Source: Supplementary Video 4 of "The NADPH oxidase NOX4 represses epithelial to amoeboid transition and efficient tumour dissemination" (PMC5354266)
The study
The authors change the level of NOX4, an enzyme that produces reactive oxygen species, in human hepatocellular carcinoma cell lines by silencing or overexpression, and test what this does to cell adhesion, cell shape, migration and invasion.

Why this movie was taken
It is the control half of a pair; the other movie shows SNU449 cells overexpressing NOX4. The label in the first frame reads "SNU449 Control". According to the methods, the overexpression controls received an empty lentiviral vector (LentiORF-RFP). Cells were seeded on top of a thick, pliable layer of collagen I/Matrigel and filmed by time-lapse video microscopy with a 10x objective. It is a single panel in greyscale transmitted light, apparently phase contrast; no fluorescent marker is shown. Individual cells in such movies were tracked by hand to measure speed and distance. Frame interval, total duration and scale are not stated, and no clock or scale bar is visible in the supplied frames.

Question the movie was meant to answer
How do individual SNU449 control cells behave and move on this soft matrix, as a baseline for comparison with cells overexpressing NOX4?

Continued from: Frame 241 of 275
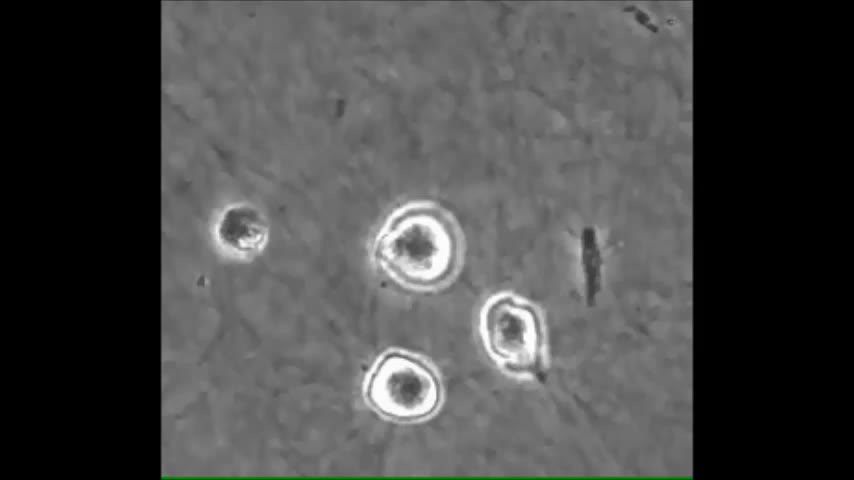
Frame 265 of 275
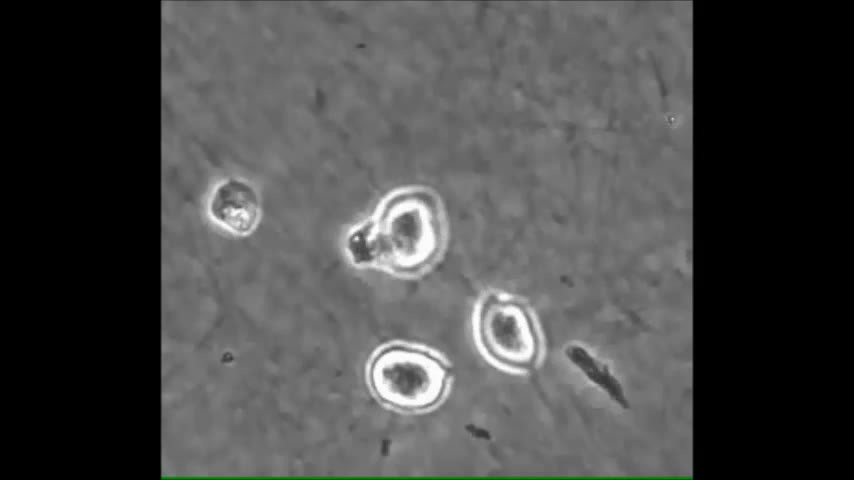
The upper cell extends toward its granular body, which re-emerges early, so it was covered rather than absorbed. The faint, organelle-free patch seen beside the body earlier shows again as a rounded veil through much of the interval, either a thin bleb or a small flat lamella. Its return at the same place suggests a lasting weak or thin region of the cell edge. The veil is gone by the end, when a late shape change leaves a pear-shaped cell with dark contents in a broad neck reaching the granular body. That continuity suggests a lobe of the cell's own, but a stretched attachment to a remnant would look similar.

The right-hand cell holds its dark tip at first, then loses it and rounds into an almond with a blunt corner. Its grip probably failed again before much traction became travel. The line toward the upper cell persists, favouring matrix or a retraction fibre.

The lower cell gradually smooths its old corner, lengthens and becomes notched at the opposite pole, another polarity flip. Once drift is considered, net travel stays small. The isolated cell shifts without visible protrusion, probably passively.

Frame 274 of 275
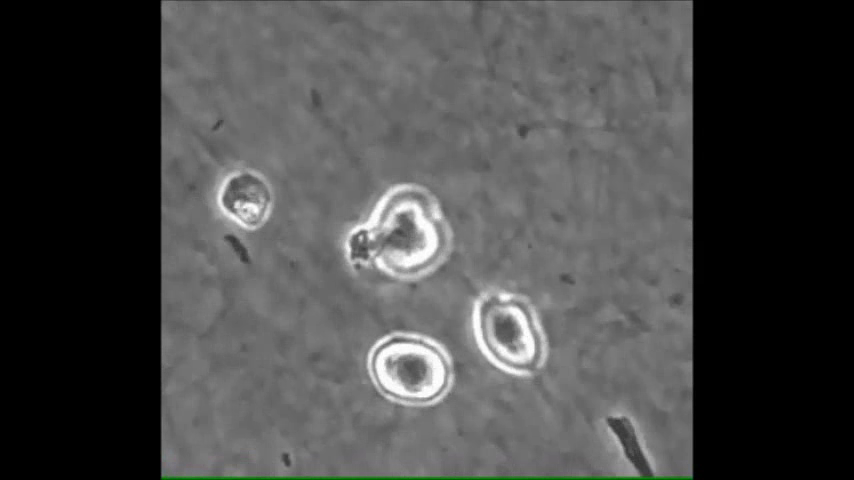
The upper cell pushes its contents toward the granular body, then partly takes them back. Its neck first broadens, making a teardrop with dark cytoplasm reaching the body, then narrows again as the main body rounds and a shallow notch forms on the opposite flank. Cortical contraction probably drives this flow, but the granular body remains distinct, so lobe versus tethered remnant stays unresolved.

The right-hand cell briefly re-forms a small dark tip along the line from its far pole, then loses most of it without advancing. The grip failure I inferred last time was therefore probably incomplete. The lower cell smooths its notch into an oval and hardly moves over the gel, ending without clear polarity. The isolated cell drifts less than a fifth of its diameter, without protrusion.

The baseline ends with the cells still rounded, repeatedly repolarising and without a sustained lamella. The small steps do add up for one cell: relative to the gel, the right-hand cell finishes about two thirds of a diameter from where it began, the lower cell about a third and the upper cell about a fifth. Weak, short-lived grip could explain such slow travel, but these frames cannot isolate NOX4's role.

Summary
No clock is visible, so times are frame numbers; the 275 frames hold only 100 different images, so a change called abrupt happened within one unknown image interval. SNU449 cells move on this soft collagen I/Matrigel bed by coupling integrin grip to actomyosin contraction; where grip is weak, contractile pressure can instead drive cytoplasm into lobes. Three rounded cells start unspread (frame 1). By frames 13–63, the upper and right-hand cells fill lobes and draw in their rears. The right-hand cell then holds pale, unfilled lobes (82–94), grows a strand from their tip and takes them back by 124, and forms a notched bean by 157. It elongates with a longer strand from the same pole by 176, moves toward it by 197, then reverses repeatedly, pointing at its neighbour at 224. The lower cell flips polarity among faint lines in the gel that are clear by 124. The upper cell rounds, stretches and re-rounds beside a granular body of unresolved origin. The gel itself deforms, stretching along the direction of the lines and shortening across it. The cells end compact at 274, with no sustained lamella. Actin, myosin and adhesions are inferred, not imaged.

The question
Partly answered. Control cells stay mostly rounded, change shape constantly and repolarise often, but migrate with little persistence. Lobe cycles show at 13–63, retained lobes at 82, a strand-led advance at 176–197 and reversals at 209–241. Individual steps gain at most about a quarter of a cell diameter. Relative to the gel, the right-hand cell ends about two thirds of a diameter from its start, the lower cell about a third and the upper cell about a fifth. The right-hand and lower cells finish about 0.9 diameter closer together, but gel deformation accounts for nearly half of that; the right-hand cell is about half a diameter farther from the upper one. The isolated, dim cell shifts about 0.7 diameter without visible protrusions, so displacement alone does not prove crawling. Three active cells and no time or length scale prevent speeds. In the paired movie, two NOX4-overexpressing cells also look rounded in sampled frames and end within about a quarter of a diameter of their starts, too few to show an effect of NOX4.

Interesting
1. The right-hand cell keeps pale lobes from about frame 77 past 94, and a dark strand grows from their tip (100–109) before they merge with the body by 115. A strand grows from the same pole again by 176, also after pale lobes. Lobes may place a gripping process, with cortical reassembly then pulling the body after it; sealed, fluid-filled blisters beside a matrix fibre are an alternative. Moderate confidence. Test with labelled actin, myosin and membrane, plus myosin inhibition.

2. Between frames 1 and 274 the gel texture stretches by roughly 14% along one diagonal and shortens by nearly 20% across it. The faint lines and the right-hand cell's strand lie roughly along the stretched direction, and its new tip at 241 re-forms on lines left where the strand had been. Collagen gels are known to be remodelled irreversibly by cell traction and by bulk strain (PMC5635002), and aligned matrix guides melanoma cells (PMC6155084). Cells here may align collagen and reuse it, but cells outside the field or a settling gel could cause the strain, and fine processes look similar. Moderate confidence in the deformation, low in its cause. Test with collagen reflection imaging, traction beads, a cell-free gel and integrin blockade.

3. The outlines of the right-hand and lower cells become about 15% broader and turn double-rimmed between frame 1 and frames 157–274. This could mean slow flattening, a thin peripheral skirt or growth, although a focus shift would also change the halo; cells in the paired movie are double-rimmed from the start. Low confidence. Test with confocal stacks of membrane-labelled cells, measuring height, volume and contact area.

